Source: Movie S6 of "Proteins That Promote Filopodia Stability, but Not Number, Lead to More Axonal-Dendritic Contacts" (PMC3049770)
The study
The authors express different proteins in cultured rat hippocampal neurons (prepared from embryonic day 18/19), including a filopodia-inducing motif of GAP-43 (GAP 1-14), a palmitoylated Cdc42, neuroligin-1 and Shank1b. They film the dendritic filopodia and ask how filopodia number, motility and stability relate to contacts with axons. They count headless protrusions 1-10 µm long as filopodia.

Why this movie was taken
It is the control, a neuron transfected with GFP alone, for comparison with similar movies of neurons expressing GAP 1-14 or neuroligin-1. GFP fills the cell and shows its shape (white on black); no axonal or synaptic marker is shown. Single panel, labelled GFP, with a clock in minutes. Live imaging at 37°C on an inverted light microscope with a 63x objective, single focal plane, one frame per minute for about 1 h (0 to 59 min). No scale bar is visible; the age of this culture is not given in the caption.

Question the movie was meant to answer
How do the filopodia of a control neuron behave over one hour?

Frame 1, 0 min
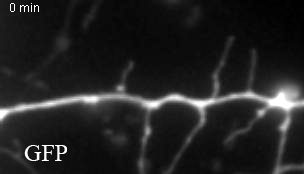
This stretch of a cultured hippocampal neuron's dendrite is probing its surroundings with thin protrusions, the candidate precursors of spines and synapses. Soluble GFP fills the cytoplasm, so brightness roughly follows local volume: the shaft and its swollen branch point are brightest and the slender processes faint. From other work, dendritic filopodia are built on loosely bundled actin of mixed polarity, so they can extend from the tip and from the root, and myosin II can contract them [PMC4559444]. Together with disassembly, this lets length change within minutes. Contact with an axon, through adhesion proteins such as neuroligin-1 binding neurexin, is thought to slow this turnover and stabilize some of them. This control, with no added motif or adhesion protein, sets the baseline for that turnover.

At the start, three headless processes rise from one side of the shaft: a short one with a round knob at its base, a long kinked one and a straight one. None has a spine-like head at its tip. On the other side, thicker processes that run out of view are probably branches, and a thin, winding one with a swelling near its base could be a filopodium or a young branch. With no scale bar, the 1-10 µm criterion cannot be checked. Axons are unlabelled, so contacts are unknown, and one frame cannot say which processes are growing, retracting or stable.

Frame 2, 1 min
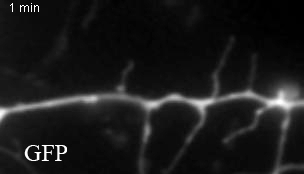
Within one minute the dendrite's protrusions mostly hold their length, and the clearest change is a change of shape. The thin, winding process beside the branch point bends more sharply just beyond its basal swelling, while its tip stays almost where it was. That pattern suggests lateral flexing of the shaft, with the tip perhaps held by the substrate or an unlabelled neighbour, rather than net growth. Local actin remodelling or myosin-driven tension could produce it; GFP reports shape, not force.

The long, kinked filopodium and the short one keep their tips in place, so any assembly and disassembly of their actin is roughly balanced for now. The straight filopodium looks slightly shorter, which could be the start of a retraction, but the whole cell is dimmer here and its thin tip may simply have faded or left the focal plane. No protrusion has clearly appeared or disappeared, and one minute is too short to call any of them stable.

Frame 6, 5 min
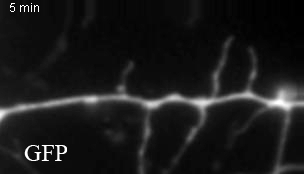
Neighbouring filopodia on this dendrite are now behaving independently, so their length seems to be set locally rather than by a signal shared along the shaft. The straight filopodium pulls back by about a quarter by 3 min, looking brighter and thicker as it shortens, which argues for real shortening rather than fading. By 5 min it is back to about its starting length, with a curved tip and a small swelling partway up. Actin assembly probably overtook disassembly and contraction within a minute or two, while the swelling could be cytoplasm or membrane moving along the shaft.

The winding process draws its tip back from 2 min and has lost nearly a third of its length by 5, while its basal swelling disappears after 3 min and the process straightens and thins. This is partial retraction, with cytoplasm probably returning to the dendrite, and it weakens my earlier idea that the tip was held. A faint, blurred streak crosses the place where the tip now ends and stays fixed as the tip withdraws, so it is probably a separate process in another plane rather than the lost end. The short and long filopodia keep their reach, but nothing shows whether axon contact holds them.

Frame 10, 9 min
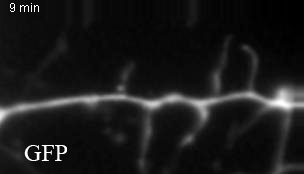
The dendrite now shows how brief a probe can be: a filopodium absent at 5 min projects from the base of a downward branch by 6 min, reaches furthest at 7, shortens at 8 and is no longer visible at 9. A small actin bundle probably assembled and then lost out to disassembly and contraction. The last frame is softer, but the shortening began before it.

The once-straight filopodium keeps growing while its tip hooks toward its long neighbour, coming very close at 7 min, then draws back with a brighter, thicker tip. If they touched, no lasting attachment formed; an unlabelled axon could also have steered it. The long filopodium swells along its lower part at 6 min and is still swollen there at 9, so it stores cytoplasm or membrane near its base while its tip, like that of the short one, keeps its reach.

The branch bearing the brief filopodium carries a bright swelling by 9 min. Beyond it the branch has dimmed since 7 min to roughly a third of its former signal but can still be followed, so it has thinned rather than retracted. Cytoplasm has probably moved into the swelling, with slight defocus adding to the dimming.

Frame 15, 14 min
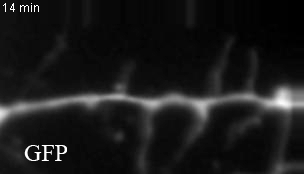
The once-straight filopodium is making repeated reaches toward its long neighbour rather than growing steadily. Its hook shortens at 10 min, extends almost to the neighbour's tip at 11, kinks sharply at 12, eases back at 13 and is gone at 14, leaving a shorter, nearly straight process. Cycles of actin assembly and pullback, with bending, probably drive this. The latest frames are softer, so part of the hook may be out of focus, but again there is no sign of lasting attachment.

The outer part of the downward branch refills by 10 min, supporting a local shift of cytoplasm rather than a retraction. Its swelling then spreads, and the brighter portion lies nearer the dendrite by 13 min, probably cytoplasm shifting inward. The long filopodium's lower part also stays swollen to 13 min, about seven minutes in all, and is much fainter at 14, although defocus is strong by then.

The winding process abruptly bends and thickens near its base at 14 min. Farther out it merges with the faint, stationary streak, so the frames do not show whether its own tip moved or was held. The long and short filopodia keep their reach.

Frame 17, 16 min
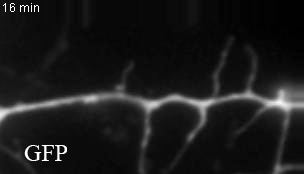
The once-straight filopodium reaches toward its long neighbour again, but first its tip swells. At 15 min it bends over and carries a bright, thick end, and by 16 min that end has spread out into a slender curved process, with a gap still separating it from the neighbour. Cytoplasm or folded membrane may have gathered at the tip and then been drawn out as actin extended again. The tip was also sharper than its blurred surroundings at 15 min, so it may have lifted into the focal plane. Lasting only about a minute, the swelling is not evidence of a spine head.

The winding process loses its bend and runs straight from near the branch point to the faint streak, which has not moved since the first minutes. Such a rapid return favours flexing over growth. The streak's fixed position says nothing about anchorage, because it is probably a separate process that the tip merely overlies. The thickening at 14 min, which I took as real, was probably largely defocus, since the whole cell looks thinner now that focus is restored.

The long and short filopodia keep their reach, and the long one is slender again along its lower part.

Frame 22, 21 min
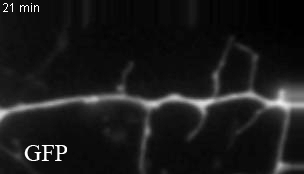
The branch that carried the brief filopodium now withdraws. It still runs out of view at 17 min, but its outer part fades and shortens at 18, leaving a stub by 19 that holds about the same length to 21. Nearby processes stay sharp, so defocus is unlikely. Loss of cytoskeletal support or tip adhesion could let it collapse this fast. The stub briefly flares into a triangular web at its bend at 20 min, gone a minute later. This may be returning cytoplasm and membrane spreading out, or a short-lived actin-driven sheet.

The hooked filopodium extends to its long neighbour's tip, appears to meet it at 18 min, opens a faint gap at 20 and closes most of it by 21. This reach lasts longer than earlier ones, and the sharp corner with straight arms hints at tension, perhaps from a weak attachment or an unseen axon. Overlap in projection cannot be excluded.

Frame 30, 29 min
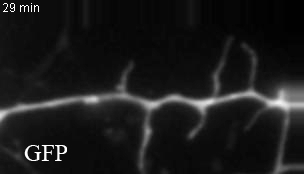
The hooked filopodium relaxes rather than consolidating its reach. Its sharp corner rounds into a smooth arc by 24 min, and the tip hovers near the long neighbour without a convincing join, edging closer at 28 min and away at 29. If tension made the corner, it has been released, so any contact at 18 min was probably weak. A swelling midway along it at 22 min is lower and fainter by 24, perhaps cytoplasm moving back to the dendrite. The short filopodium shows a stronger pulse: at 27 min its whole length brightens and its tip swells, and by 28 it is slim again with its reach unchanged.

The winding process withdraws by more than a quarter in a single minute, between 27 and 28 min. This exposes the faint streak it had been overlying, which has held the same place since the first minutes and so was not left behind by this retraction. It is probably another, out-of-focus process, perhaps one the tip had been lying against.

The stub flares again at its bend at 26 min and smooths by 28 without changing length much. Recurrence so long after the collapse favours local actin-driven sheets over returning material. The long filopodium keeps its reach.

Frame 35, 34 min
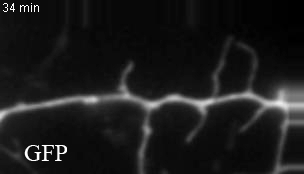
The hooked filopodium resumes searching, and its visible length now swings within single minutes. Its hook shortens at 30 min, partly returns at 31, is lost again at 32 and then reaches by 33 to just short of the long neighbour's tip, where it still arches at 34. Fast actin assembly and pullback could do this, but a gain of more than a quarter of its length in one minute may also mean the flexible end swings out of the focal plane and back. A swelling low on its shaft at 33 min, fainter by 34, is probably cytoplasm being redistributed. Either way, the tip shows no lasting attachment.

The winding process brightens and by 34 min has regained about half of what it lost at 28, so cytoplasm is refilling it and its withdrawal has partly reversed. The stub's length stays close to the range it has shown since the collapse. The short filopodium is fuller throughout, and its base thickens at 30 and 32 min. The round knob beside that base, there since the start, stands apart at 31 and 33 and fuses with the thickened base at 32 and 34. It could be a stubby protrusion or a varicosity, and unlike the passing pulses it persists. The long and short filopodia keep their reach.

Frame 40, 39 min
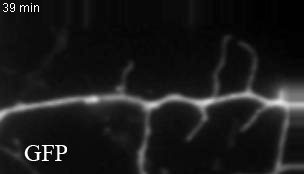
The neuron is moving cytoplasm or membrane through its protrusions in brief pulses that leave no lasting heads. The stub's tip rounds into a bright bulb at 35 min, which elongates at 36 and is nearly gone by 37, with little change in length. The short filopodium's tip beads at 37 min and slims by 38. Local actin rearrangement or membrane folding could produce such swellings. A snapshot might mistake either for a spine head, but each lasts only a minute or two. The stub's bend also sharpens and thickens at 39 min, the site that flared before.

The hooked filopodium appears to meet its long neighbour's tip at 35 min, stays very close through 37, then backs away. Meanwhile the long filopodium's tip bends toward it from 37 min, so keeping its reach did not mean being inert. A transient adhesive pull or independent flexing could explain this, but the contact does not last. The winding process stretches back to the fixed, faint streak at 37 min, close to its length before 28, and shortens again by 38. The streak itself does not shift, so this looks like a brief probe onto, or over, a separate process.

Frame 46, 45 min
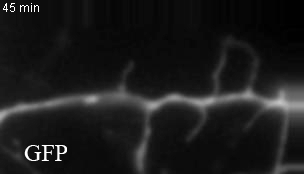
The hooked filopodium now makes its longest-lasting meeting with its long neighbour. It extends across the gap within a minute, and from 40 to 45 min the two form an almost continuous arch. Its far arm straightens at 41 min, with a sharp bend, then rounds again while the join persists, so loss of a corner need not mean release, as I inferred at 29 min. Membrane adhesion could hold the tips together, but they may simply overlap in projection, or both may follow an unseen axon. Since both arise from this dendrite, their meeting would not itself be a synapse.

Cytoplasm or membrane still moves in brief pulses: the stub's tip brightens at 40 and 42 min and slims by 43, the winding process beads near its end at 41, and the hooked filopodium swells partway along at 44. The stub's thick bend smooths by 40 min. The winding process's late fading is probably partly defocus. The short filopodium keeps its reach.

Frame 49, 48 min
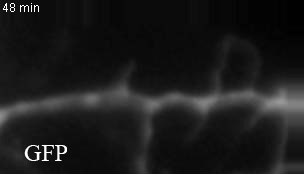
The dendrite's filopodial layout holds over these three minutes, and the arch between the hooked filopodium and its long neighbour has now kept its outline for about eight minutes. No earlier meeting lasted that long, so a weak adhesion between the two membranes, or a shared unseen support, is somewhat more plausible, though overlap in projection is not excluded. The hooked filopodium fades most by 48 min, but the whole cell keeps softening, shaft included, so this is probably loss of focus rather than retraction.

The thick branch beside the stub loses about a third of the swelling farther along it between 45 and 46 min, while its part nearer the dendrite does not dim, so cytoplasm has probably moved on rather than merely blurred. The stub keeps its position, and its curve shows no change beyond the blur. Its broader, wedge-shaped base at 48 min cannot be distinguished from defocus, so I would not count it as another flare. The short filopodium keeps its reach.

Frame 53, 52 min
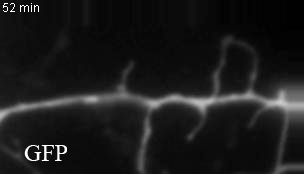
The dendrite comes through these four minutes with its protrusions essentially in place. Focus is poorest from 49 to 51 min, when the arch between the hooked filopodium and its long neighbour can barely be followed, but it has the same outline at 52 min, about twelve minutes after it formed. When focus returns, the hooked filopodium's slender arm runs right up to the neighbour's tip, where the signal is slightly thicker. That confirms the fading at 48 min was defocus, not retraction. Continuous contact through the blur is likely but was not seen. Such persistence favours a weak membrane adhesion or shared unseen support, but overlapping tips would also thicken the signal, and neither explanation requires a synapse.

The stub's base is slim again, so its wedge at 48 min was probably blur too. It curves smoothly to a small bulb at its tip, probably another pocket of cytoplasm or membrane. The hooked filopodium also carries a slight swelling on its lower half, but the blur hides when either arose. The winding process still stops short of the faint streak, and the short filopodium keeps its reach.

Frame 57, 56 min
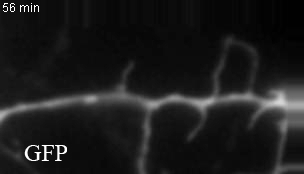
The neuron keeps shifting cytoplasm or membrane through its protrusions in one- to three-minute pulses while their overall reach barely changes. The hooked filopodium's low swelling is gone by 53 min, just as the winding process briefly thickens at its base. The short filopodium's tip brightens at 54 min and slims at 55 as its base fills out, consistent with material moving back toward the dendrite. The stub's tip bulb also slims by 55 min with little loss of length, so it too was no lasting head.

At 55 min a swelling appears on the branch descending from the branch point and is still there, more diffuse, at 56. By then a small flap has emerged sideways from the bright stump on the opposite side of the branch point, probably local actin-driven protrusion, although one frame cannot show whether it will last.

The arch has now persisted for about sixteen minutes, through these changes in cytoplasmic filling, strengthening the case for weak adhesion or shared support without excluding overlap.

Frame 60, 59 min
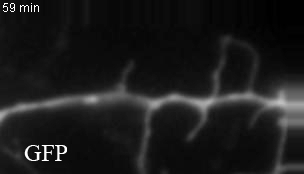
The dendrite ends the hour still making probes that last no longer than a minute or two. The sideways flap at the bright stump is gone by 57 min, leaving a blunt point, so it was a passing protrusion. In that same frame a thin, angled process links the base of the winding process to the descending branch, where the swelling was, and it is absent by 58. Rapid actin assembly and collapse could produce it, perhaps using material from that swelling, but one frame cannot show which side it grew from, and it may have swung into focus. The branch swells again at that site at 59 min. The long filopodium swells at its kink at 57 min and again at 59, another brief pulse of cytoplasm or membrane.

The arch has now lasted about nineteen minutes, with overlap still possible. Over the hour, this control neuron kept a few long-lived filopodia whose tips, shapes and filling kept changing, among short-lived probes. None formed a lasting head at its tip; the lasting swelling is the knob beside the short filopodium's base, less distinct since the blur. With axons unlabelled, stability cannot be tied to contact.

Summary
The dendrite samples its surroundings with thin protrusions. From other work, dendritic filopodia hold mixed-polarity actin that can extend them from tip or root and that myosin II can contract [PMC4559444]. GFP shows their shape and filling, not the actin itself.

Three filopodia on one side of the shaft last the whole hour, their bases fixed. The short and long ones largely keep their reach. The third shortens by about a quarter by 3 min, regrows by 5, then hooks repeatedly toward its long neighbour; from 40 to 59 min the two form a nearly continuous arch, barely traceable through defocus at 49-51 min.

Other protrusions are less durable. One probe lasts from about 6 to 8 min, and a sideways flap and a thin angled link each appear for about a minute near the end. A long branch shortens to a stub between 17 and 19 min and never regains its length. The winding process loses nearly a third of its length by 5 min and more than a quarter of the rest between 27 and 28, partly regrows from 34, reaches out briefly at 37 and ends short. The faint streak near its tip stays fixed all along and is probably a separate, out-of-focus process. Swellings come and go within minutes, leaving no lasting heads at filopodial tips, but a round knob beside the short filopodium's base persists.

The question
In this control neuron, a few filopodia persist for the hour while their tips extend, bend and retract, and short-lived probes appear and vanish beside them. Neighbours act independently, and no filopodium matures into a headed spine. The frames at 0, 29 and 59 min show the persistence; 5-9 min show rapid turnover, 17-19 min the collapse, and 40-59 min the arch.

The movie answers the question partly. It shows the behaviour clearly, but for one dendrite stretch in one focal plane, without a scale bar, and with blur at about 10-15 and 45-51 min. It cannot link stability to axon contact or, alone, show differences from GAP 1-14 or neuroligin-1 neurons.

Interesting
1. Two filopodia of the same dendrite stay apparently joined for about nineteen minutes after repeated brief approaches. In similar rat hippocampal cultures, dendritic filopodia that miss axons touch one another at sites rich in β-catenin and ZO-1, mostly for an hour or more before detaching, and do not become spines [PMC3788765]. The arch could be such an adhesion, or a shared unseen axon. I am confident of the persistence, but not of contact, since the tips may overlap in projection. Confocal stacks with membrane, axonal and ZO-1 labels, then perturbing nectins or cadherins, would test this.

2. Swellings pulse through protrusions, mostly for one to three minutes and often with little length change, although one low on the long filopodium lasts about seven (6-13 min). They may be shifting cytoplasm, folded membrane or actin patches. I am fairly confident of the pulses, but not of their cause. Imaging soluble GFP, a membrane marker and an actin reporter together would separate these.

3. The branch collapses within about two minutes, yet its stub persists for forty and flares at its bend at 20 and 26 min. The bend may mark a cytoskeletal or adhesive boundary. I am confident of the collapse, but the boundary is a guess. Imaging microtubules, actin and adhesions, then cutting one tip by laser, would test it.

